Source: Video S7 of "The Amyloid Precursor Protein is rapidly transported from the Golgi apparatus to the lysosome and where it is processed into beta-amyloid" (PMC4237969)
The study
The authors tag the Amyloid Precursor Protein (APP) with photoactivatable GFP (paGFP), switch it on in the Golgi of single living cells with a 405 nm laser, and follow where it goes and how long the signal lasts.

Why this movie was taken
It is the drug-treated test of APP carrying the Swedish mutation. A cultured SN56 cell (cholinergic neuronal line) expresses GalT-CFP (blue, Golgi), LAMP1-mRFP (red, lysosomes) and βAPPsw-paGFP (the C-terminal 112 amino acids of APP with the mutation; green only once photoactivated). paGFP is on the cytoplasmic tail, so γ-cleavage would free it into the cytosol. The cell was treated with 100 µM chloroquine, which raises lysosomal pH. Small circles over the Golgi mark the photoactivation sites. For the first 15 min irradiation alternates with imaging (on-screen label shows when); then a chase without irradiation. Confocal, single panel, about 30 s between images; printed clock reaches about 62 min. Scale bar 5 µm.

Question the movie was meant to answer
Under chloroquine, where in the cell does green signal appear during photoactivation, and how do its location and brightness change during the chase?

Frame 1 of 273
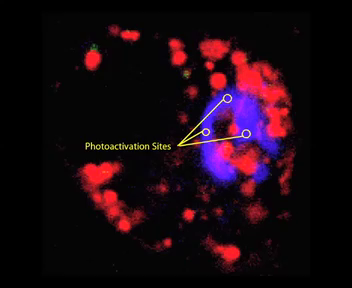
This SN56 cell makes βAPPsw, a short C-terminal piece of APP with the Swedish mutation, which passes through the Golgi on its way out. In other work, APP leaving the Golgi can go to the plasma membrane, to endosomes or to lysosomes. β-cleavage, which the Swedish mutation favours, followed by γ-cleavage yields Aβ and frees the cytoplasmic tail. Here that tail carries paGFP, so the signal could fade if γ-secretase releases it into the cytosol or if lysosomal proteases destroy it. Chloroquine neutralises lysosomes, which should impair acid-dependent breakdown and perhaps γ-cleavage there. The experiment tests whether Golgi-derived protein still reaches lysosomes and then persists.

At the start, the GalT-CFP Golgi forms a compact, looped ribbon, probably beside the nucleus, which would occupy the large unlabelled area. LAMP1 compartments crowd around the Golgi and line the cell periphery. Many are large and rounded, consistent with chloroquine swelling, though there is no untreated cell here for comparison. Some LAMP1 signal overlaps the Golgi, so lysosomes lie close to it or LAMP1 is in transit through it. The Golgi, including the three target sites, shows no evident paGFP signal. Only faint specks appear near a few LAMP1 structures, probably autofluorescence or slight prior activation, so βAPPsw is essentially still dark.

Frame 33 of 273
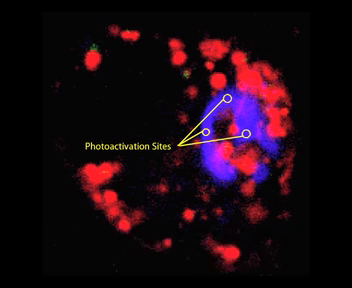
The cell has not visibly changed: βAPPsw in the Golgi is still dark, and every LAMP1 compartment and the GalT-CFP ribbon keep the same outline down to fine speckle. Living lysosomes usually jiggle or shift along microtubules within tens of seconds, so this is almost certainly one pre-activation image held on screen. The stillness therefore says nothing about whether chloroquine slows lysosome movement, and the unchanged faint specks beside a few LAMP1 structures cannot show whether that signal is stable.

This remains the baseline. With almost no paGFP signal in the Golgi or lysosomes, a clear later rise in LAMP1 compartments away from the three target sites would suggest that βAPPsw was activated in the Golgi and then delivered there, although stray activation of protein already in nearby lysosomes would have to be excluded.

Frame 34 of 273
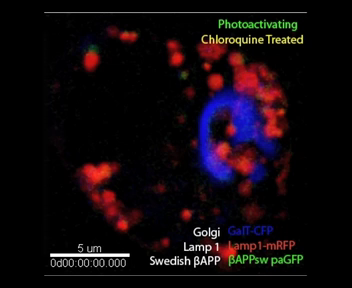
The timed experiment starts here, with the clock at zero and the photoactivating label on, but βAPPsw has not visibly lit up or moved. The GalT-CFP ribbon shows no clear paGFP signal at the three target sites, and the LAMP1 compartments keep their arrangement, so this is probably the same moment or very close to it, displayed with different contrast.

With the LAMP1 signal less saturated, many lysosomes beside the Golgi and in the peripheral cluster show a weak green-channel component. This corrects the earlier view that only a few specks carried signal: the lysosomal baseline is low but not zero. Fresh delivery is unlikely, because protein activated in the Golgi should brighten there first. Lysosomal autofluorescence, which undegraded material under chloroquine could add to, mRFP bleed-through or slight prior activation of βAPPsw could explain it. Later delivery must therefore be judged as a rise above this level.

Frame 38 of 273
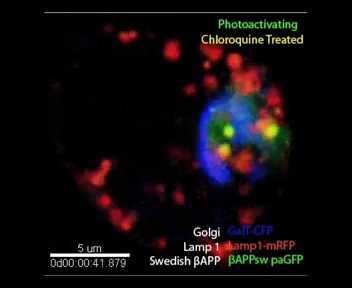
Photoactivation has switched on βAPPsw, and by 21 s its strongest signal is in LAMP1 compartments rather than the Golgi. Two lysosomes inside the Golgi loop and one in the neighbouring peripheral cluster are bright, while the GalT-CFP mass beside them brightens modestly and a diffuse haze fills the loop. Distant lysosomes stay dark, so activation is local.

These three compartments sat in almost the same places at time zero, about 1–2 µm from the nearest target site. Two explanations remain open: stray light may have lit βAPPsw already stored in them, which chloroquine could have preserved, or protein activated in the Golgi may have passed very quickly into lysosomes touching it. In the same group's work nocodazole abolished delivery to lysosomes, so they argue against accidental irradiation (PMC5077117); that favours transfer, but cells without chloroquine may hold little stored βAPPsw to light up. The earlier expectation that the Golgi would brighten first is not supported. The haze could be small carriers, out-of-focus Golgi or released tail.

From 21 to 42 s the bright lysosomes persist, and signal extends slightly around the upper Golgi. The lysosomes also shift and regroup, and one at the far cell edge has left the focal plane, so chloroquine has not immobilised them.

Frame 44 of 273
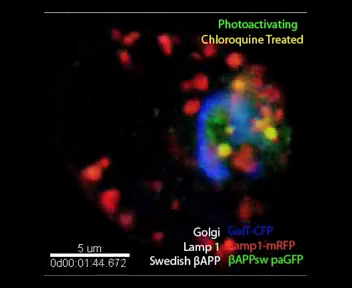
ΒAPPsw signal is spreading among the LAMP1 compartments next to the Golgi while photoactivation continues. The lysosome group capping the Golgi, largely without paGFP at 42 s, picks up signal from about 1:03, and by 1:45 one compact lysosome there is clearly positive. More members of the neighbouring peripheral cluster also carry it. Lysosomes across the cell stay dark, so paGFP activation or delivery remains local.

This stepwise gain fits Golgi-derived βAPPsw reaching lysosomes within a minute or two. However, exchange between touching lysosomes, arrival of an already labelled one, or repeated stray 405 nm light could look the same.

Of the two bright lysosomes inside the Golgi loop, the lower becomes richer in βAPPsw, while the upper shrinks and dims from 1:24. Probably it is leaving the focal plane or passing on its contents; degradation cannot be inferred. The Golgi and loop haze brighten slightly, so the activated protein has not simply emptied into lysosomes.

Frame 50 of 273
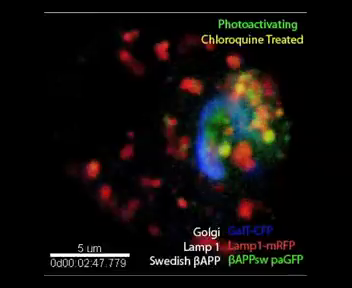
ΒAPPsw is now entering many of the LAMP1 compartments capping the Golgi. One was clearly positive at 1:45, more join by 2:06 and 2:27, and by 2:48 mixed paGFP–LAMP1 signal runs almost continuously from the cap into the peripheral cluster. The Golgi and loop haze keep their signal, so continuing activation probably replaces whatever leaves.

At 2:27 small paGFP-rich spots with little LAMP1 sit at the cap's outer edge. They could be Golgi-derived carriers or early endosomes, though lysosomes moving between channel exposures could look similar. A faint paGFP speck well away from the Golgi at 2:06–2:27, and weak paGFP in lysosomes on the ribbon's outer side at 2:48, hint at wider dispersal.

The large LAMP1 compartment beside the lower Golgi gains little, so proximity alone does not determine loading. The upper lysosome inside the loop keeps LAMP1 while its paGFP weakens, making focal drift alone less likely; mixing or replacement by another lysosome may explain it.

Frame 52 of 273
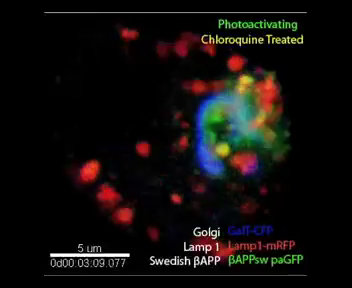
The Golgi now shows clearly more activated βAPPsw, but part of this single 21 s step is probably a change of optical section. Golgi-region paGFP jumps by about a fifth after being nearly level for 40 s, yet GalT-CFP rises by about 15% in the same step and lysosomes rearrange across the whole cell. The paGFP along the inner face of the curved ribbon looks more like structured membrane than haze, probably Golgi or trans-Golgi network, although GalT-CFP cannot separate them. It does not show that protein is arriving faster than it leaves.

The lower lysosome inside the loop and a pair in the cap keep their βAPPsw, while LAMP1-rich, paGFP-poor compartments now occupy the cap's outer side. The bright lysosome in the peripheral cluster and the small upper one inside the loop are no longer distinct. Movement out of focus best explains so abrupt a loss; degradation is not shown. Lysosomes beyond the ribbon's outer side now lack clear paGFP, which weakens the earlier hint of wider dispersal.

A very faint paGFP haze is becoming detectable in the cytoplasm just outside the Golgi, so some release or fine membrane traffic cannot be excluded.

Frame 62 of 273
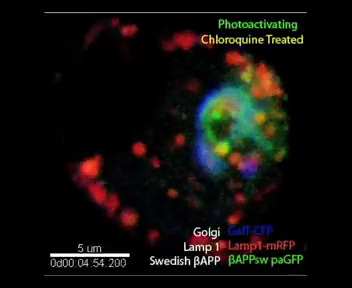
Activated βAPPsw is nearing a plateau in the Golgi while it also sits in nearby lysosomes and begins to haze the cytoplasm. Between 3:09 and 4:54 paGFP along the upper ribbon rises by only about a tenth, whereas GalT-CFP there fades by 15–25%, probably bleached by the repeated 405 nm light. The ribbon therefore looks more fully loaded than the βAPPsw gain alone would make it. Continued activation is apparently almost balanced by loss or export.

At 3:30, small paGFP-rich, LAMP1-poor spots fill the gap between Golgi and cap. By 3:51 they have mostly gone, and some cap lysosomes contain more mixed signal. That sequence fits carriers or early endosomes delivering βAPPsw, but fusion is not resolved and lysosomes are regrouping at the same time.

Two βAPPsw-positive lysosomes become distinct in the peripheral cluster by 3:51 and persist, as does the one inside the loop, so there is no sign of rapid loss there. The far-edge lysosomes move but stay essentially unlabelled. A faint diffuse paGFP signal now extends 3–6 µm from the Golgi, about twice its level at 3:09, while the presumed nucleus stays dark; it could be released tail or membranes too fine to resolve.

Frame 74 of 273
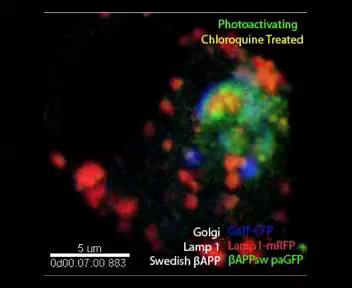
Activated βAPPsw has stopped building up in the Golgi even though irradiation continues. From 4:54 to 6:39 paGFP stays level along the inner face of the Golgi limb nearest the peripheral cluster, while GalT-CFP fades there by about a quarter, so the limb looks richer in cargo mainly because its Golgi marker is dimming. In the upper loop and over the ribbon beside it, LAMP1 spreads into an area where paGFP hardly changes. More overlap there may mean lysosomes moving against, or exchanging with, Golgi or trans-Golgi membranes, although overlap in depth could look the same. The cytoplasmic paGFP haze keeps rising slowly, so some activated protein is leaving or being released.

The lysosome low inside the loop and those in the peripheral cluster fade over the same period. They lose LAMP1 as well as paGFP, so drift out of focus is likelier than selective βAPPsw degradation.

At 7:00, the Golgi suddenly appears as a cap with separate pieces, and lysosomes change position across the whole cell. So global a change within 21 s points to a shifted focal plane, not Golgi fragmentation. In this new section, two isolated GalT-CFP pieces carry little paGFP, so labelling is uneven across the Golgi. The cap appears poorer in paGFP, but its lysosomes may be different ones. Most distant lysosomes remain largely unlabelled.

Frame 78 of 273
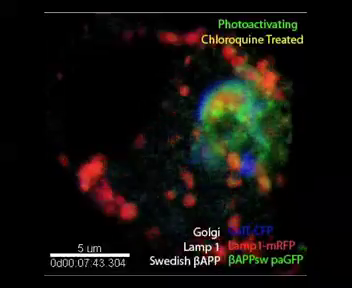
The Golgi is still a continuous looped structure that holds activated βAPPsw. By 7:43, GalT-CFP membranes again surround a dim centre, with paGFP along their inner face. The separate Golgi piece nearest the large unlabelled area turns diffuse at 7:21 and then gives way to a faint limb of the loop, supporting a focal shift rather than fragmentation. The other piece stays compact and paGFP-poor, so uneven labelling persists there.

The LAMP1 compartments in the upper loop keep paGFP, but the upper part becomes relatively LAMP1-rich by 7:43 while the lower edge stays paGFP-rich. Sorting or exchange could do this, as could a new optical section, so it does not show degradation. Small paGFP-rich spots on the Golgi's peripheral side disappear by 7:21, consistent with mobile carriers or loss of focus. A mixed paGFP–LAMP1 compartment becomes distinct just beyond the lower Golgi at 7:43, perhaps a loaded lysosome moving outward. Far-side lysosomes remain essentially unlabelled.

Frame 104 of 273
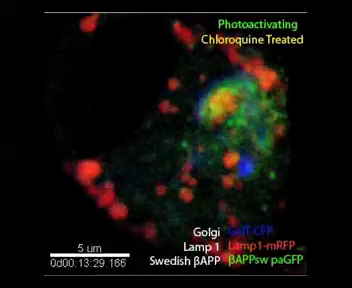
Activated βAPPsw in the Golgi is now falling although irradiation continues, while LAMP1 gathers over the paGFP-rich upper loop. Golgi-region paGFP drops by roughly a fifth between 8:25 and 13:29. Export, bleaching, exhaustion of activatable protein and a changing focal plane could all contribute; the lower Golgi limb fades after 10:33, probably leaving focus. In the upper loop paGFP stays about level but LAMP1 rises by about half, so separate paGFP-rich and LAMP1-rich zones at 10:33 become mixed signal by 13:29. Contact or mixing between compartments could do this, though overlap in depth remains possible. A LAMP1 body on the loop's inner side stays distinct from 8:25 to 12:19, then lies against or merges with that mass.

The main gain outside the Golgi is diffuse: paGFP across the cytoplasm climbs until about 11–13 min, to roughly ten times its level at time zero yet still faint, while the presumed nucleus stays dark. In the untreated βAPPsw cell a much stronger haze fills the cytoplasm and its nucleus also stays dark, so nuclear darkness cannot rule out release; the haze may be freed tail or unresolved membranes. The compact GalT-CFP piece remains paGFP-poor, lysosomes just beyond the lower limb carry modest paGFP, and far-side ones remain almost unlabelled. Small LAMP1-poor paGFP spots at 10:33 and 13:29 fit carriers or early endosomes.

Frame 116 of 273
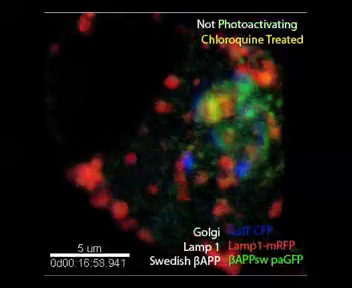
The cell has entered the chase: the photoactivating label switches off between 14:39 and 15:14, so from here a fall in Golgi paGFP is no longer hidden by new activation. In the first two minutes βAPPsw leaves no compartment abruptly. The Golgi keeps much of its signal, although by 16:58 paGFP on the upper ribbon looks thinner and patchier, which could be early export or a slight focal change.

The LAMP1 mass in the upper loop stays strongly positive and resolves into paGFP-rich and LAMP1-rich halves, suggesting neighbouring compartments that have not fully mixed. Lysosomes beside the lower Golgi become relatively paGFP-poor; lysosome exchange, focus or some βAPPsw loss could explain this.

The lower Golgi loop reappears, supporting the earlier focus explanation, and a second compact, paGFP-poor Golgi piece sharpens. On the far side, a lysosome separates from its cluster at 14:39 and regroups by 15:48, so lysosomes remain mobile under chloroquine, yet that cluster gains no clear βAPPsw.

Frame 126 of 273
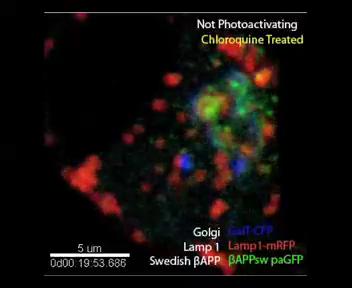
About five minutes into the chase, βAPPsw is still in the Golgi loop and its neighbouring lysosomes, while more of it appears in small structures around them. On the upper ribbon, paGFP resolves into discrete patches. From 18:08, small paGFP-rich spots become more noticeable toward the cell edge and the lower cytoplasm. With no new activation, this fits slow export in carriers or endosomes, though a slight focal change could also sharpen them.

In the upper loop, the paGFP-rich compartment loses relative LAMP1 signal but not paGFP, and by 19:53 the two halves look less separate, suggesting rearrangement or partial mixing. One lysosome in the peripheral cluster gains relative paGFP by 18:43 and stays positive, so chloroquine-treated lysosomes show no rapid βAPPsw loss.

The two compact Golgi pieces remain paGFP-poor, so they probably exchange little cargo with the activated loop. The far-side lysosomes remain unlabelled, and the presumed nucleus stays dark.

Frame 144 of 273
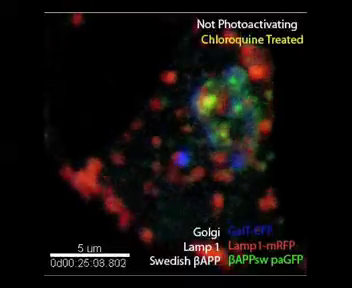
Ten minutes into the chase, activated βAPPsw is draining slowly from the Golgi while the lysosomes it encloses hold on to it. From 22:13 paGFP thins along the upper ribbon and shrinks towards two persistent foci, leaving GalT-CFP relatively more evident. These may be trans-Golgi exit sites. Export probably explains the loss, although bleaching could contribute.

In the upper loop, the paGFP-rich compartment stays bright and compact, but its LAMP1-rich neighbour separates from it again by 20:29 and remains paGFP-poor. This argues against the partial mixing suggested at 19:53. Lower in the loop, paGFP shifts from the Golgi limb at 21:38–22:13 to a compact paGFP–LAMP1 structure by 25:03, consistent with local delivery, though overlap in depth is possible.

Retention is not uniform: the positive lysosome in the peripheral cluster loses relative paGFP after 20:29 while keeping LAMP1. Residual degradation, exchange or replacement by another lysosome could explain that. Small paGFP-rich spots near the cell edge also become scarcer, and far-side lysosomes remain unlabelled.

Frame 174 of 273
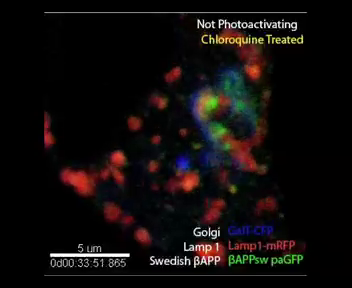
Nineteen minutes into the chase, βAPPsw is still leaving the Golgi, and a few lysosomes outside it now pick up signal. The upper ribbon's two foci dissolve into weak, diffuse paGFP while GalT-CFP remains, as expected for continued export, though bleaching may contribute.

Two candidate deliveries appear. Beside the compact, paGFP-poor Golgi piece, a small paGFP-positive spot lies against a LAMP1 lysosome from 28:03, stays at its edge through 30:58, and by 33:51 the two look like one larger mixed body. On the side toward the presumed nucleus, another lysosome gains paGFP on one flank from 26:18, its paGFP-to-LAMP1 ratio roughly doubling or more by about 29 min and staying raised. Both fit docking and perhaps fusion of a carrier or endosome, but overlap is possible.

In the upper loop, the bright compartment keeps its paGFP with little loss, with LAMP1 now mostly on its Golgi-facing side. Lower down, paGFP again lies in LAMP1-poor patches along the Golgi limb, weakening the earlier case for local delivery there. The far-side lysosomes show a slight rise in paGFP at a given LAMP1 brightness, close to the limit of detection, while the cytoplasmic haze falls and the presumed nucleus stays dark.

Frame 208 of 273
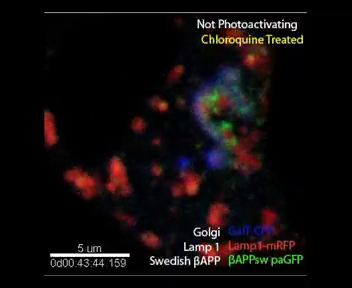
Twenty-nine minutes into the chase, activated βAPPsw is now declining in the upper-loop compartment that had held it, as well as in the Golgi. That compartment goes from a compact bright body to a dimmer, patchy one by 43:44, its peak paGFP down by more than a quarter, while the adjoining LAMP1 body and GalT-CFP ribbon persist. Retention there is therefore long but not complete. Redistribution, residual degradation or tail release could contribute, as could bleaching or slight focal drift. The upper ribbon also becomes poorer in paGFP, fitting continued export, whereas small foci persist along the lower limb, close to LAMP1 signal.

Outside the loop, the lysosome beside the compact Golgi piece keeps its modest mixed signal, so the suspected delivery is at least lasting. The lysosome toward the presumed nucleus holds its one-sided paGFP, most distinctly around 37–43 min, so that label also lasts. More distant lysosomes carry a faint but persistent paGFP excess over their starting level; slow accumulation is possible, though fading of LAMP1-mRFP exaggerates it. The LAMP1-poor spot beside the loop stays nearly stationary and then fades, suggesting a tethered endosome rather than a fast carrier. The compact Golgi piece dims while another, paGFP-poor and partly overlapping LAMP1, emerges beside the lower limb, probably through movement or focus.

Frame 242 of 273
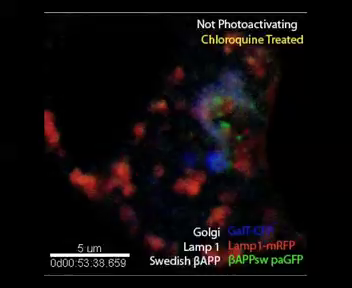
Activated βAPPsw keeps draining from the Golgi and the upper-loop compartment, about 39 minutes into the chase. paGFP there fades gradually to small remnants, while the GalT-CFP ribbon and adjoining LAMP1 body remain. Because LAMP1 persists, loss of the whole compartment from focus is a less likely cause; continued export, slow breakdown, tail release or bleaching remain possible.

One compact paGFP focus in the lower loop resists this decline and is almost as bright at 53:38 as at 43:44. LAMP1 lies against it rather than filling it, so it may be a trans-Golgi or endosomal store rather than a lysosome. A small paGFP spot just outside the loop at 53:38 could be a carrier, but a single sighting cannot show its route. The GalT-CFP body beside the lower limb grows brighter yet stays paGFP-poor, while its older neighbour fades.

The lysosome beside the compact Golgi pieces loses most of its paGFP tint by 48:23 but keeps LAMP1, so the suspected delivery there was not as lasting as I suggested. The lysosome toward the presumed nucleus still shows a weak mixed tint. Far-side lysosomes move slightly and keep a small paGFP excess over their early level. That is far less than the Golgi has lost, so most of the lost signal does not visibly accumulate there.

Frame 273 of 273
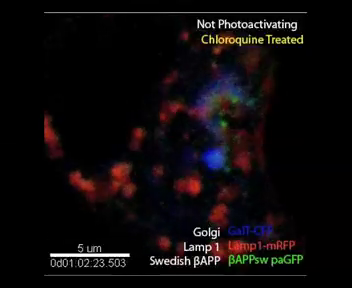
About 47 minutes into the chase, the cell has lost most activated βAPPsw, and most of what remains is still in and around the Golgi. The lower-loop focus and the upper-loop remnant hold nearly steady until 1:00:03, then both dim abruptly by 1:00:38 as the compact GalT-CFP body brightens. So sudden a joint change points to a slight focal shift rather than rapid export or breakdown. By 1:02:23 weak paGFP lies mainly along the inner face of the ribbon, consistent with residual Golgi or trans-Golgi cargo.

The small spot outside the loop dims at 54:49 and is no longer distinct by 56:34, leaving its destination unknown. The lysosome toward the presumed nucleus loses its mixed tint as lysosomes there regroup, so lasting delivery is not supported.

Overall, paGFP appeared first in the Golgi region and nearby LAMP1 compartments, with a weak cytoplasmic haze, persisted there for tens of minutes, then declined. Far-side lysosomes end with only a small paGFP excess, part of which may reflect mRFP fading, and the presumed nucleus stays dark. Dispersal, residual breakdown, tail release and bleaching remain possible. Slower loss under chloroquine is not shown: the Golgi of the untreated βAPPsw cell held its displayed paGFP for an hour.

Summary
ΒAPPsw passes through the Golgi of this SN56 cell and meets LAMP1 compartments crowded around it, which chloroquine should have made less acidic. It is essentially dark at time zero. By 21 s of photoactivation, paGFP is strong in a few LAMP1 compartments 1–2 µm from the target sites and weaker in the Golgi itself. Golgi paGFP climbs until about 4–6 min, then levels off and falls by about a quarter before irradiation ends, while GalT-CFP fades by more than half, through bleaching and a focal shift at 7:00. By 13:29 mixed paGFP–LAMP1 signal occupies the upper loop, mainly because LAMP1 gathers over paGFP already there. A faint cytoplasmic haze rises about tenfold, sparing the presumed nucleus, and declines in the chase.

After activation stops (14:39–15:14), Golgi-region paGFP falls gradually by almost two-thirds by 62 min. The ribbon retreats to foci by 25:03. One upper-loop compartment stays bright until about 34 min, dims by 43:44 and ends at roughly 40% of its peak. GalT-CFP around the Golgi hardly changes during the chase, so focal drift does not explain most of the loss; export, residual breakdown, tail release and paGFP bleaching could. Far-side lysosomes gain only slightly, from about 20 min onward.

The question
Partly answered. During photoactivation, βAPPsw-paGFP appears in LAMP1 compartments beside the Golgi and in the Golgi itself (frames 38, 44 and 78), with possible small carriers and a weak cytoplasmic haze. During the chase it persists longest around the Golgi: the ribbon dims first, the upper-loop compartment stays bright beyond frame 144 and fades by frames 208–242, and little is left at frame 273. Delivery is not proven here, because stray activation and overlap in depth could mimic it, although nocodazole abolished lysosomal delivery in the group's other work (PMC5077117).

The study's other movies sharpen the comparison. In the untreated βAPPsw cell, haze fills the cytoplasm to about 40% of Golgi brightness by 15 min, against roughly 15% here, and the Golgi keeps its paGFP for an hour. Chloroquine is therefore associated with less diffuse cytoplasmic signal, as expected if it limits tail release, but not with slower overall loss. With transport blocked by nocodazole and cytochalasin, Golgi paGFP still falls by over 40% in the chase, so bleaching may explain a sizeable part. These are single cells with different display settings, so replicates with matched settings are needed.

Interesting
1. Compact GalT-CFP bodies beside the lower Golgi stay paGFP-poor (frames 78, 144 and 273). They are not one continuous body: one fades by about 31 min, another by 44 min, and a third emerges from about 37 min. The transport-blocked cell has a similar unlabelled body. They may be Golgi elements that exchange little cargo with the activated ribbon, or may lack βAPPsw. The low signal is fairly certain; its cause is not. Activating one directly would test for cargo, and bleaching its GalT-CFP would test continuity.

2. A paGFP-rich compartment and a LAMP1-richer neighbour in the upper loop stay distinct for many minutes (clearest 20:29–25:03). Chloroquine may impair fusion, or these may be different endosomal stages. Confidence is moderate, since depth is unresolved. Fast volumetric imaging with Rab5, Rab7 and a fluid-phase tracer, with and without chloroquine, would distinguish these.

3. A compact lower-loop focus keeps nearly constant paGFP from about 44 to 60 min while the rest declines, with LAMP1 beside rather than throughout it. It could be a trans-Golgi exit site or an endosomal store. Confidence is low to moderate, as it may not be one structure throughout and it drops with an apparent focal shift at the end. TGN46 and Rab11 markers, plus correlative electron microscopy, could identify it.

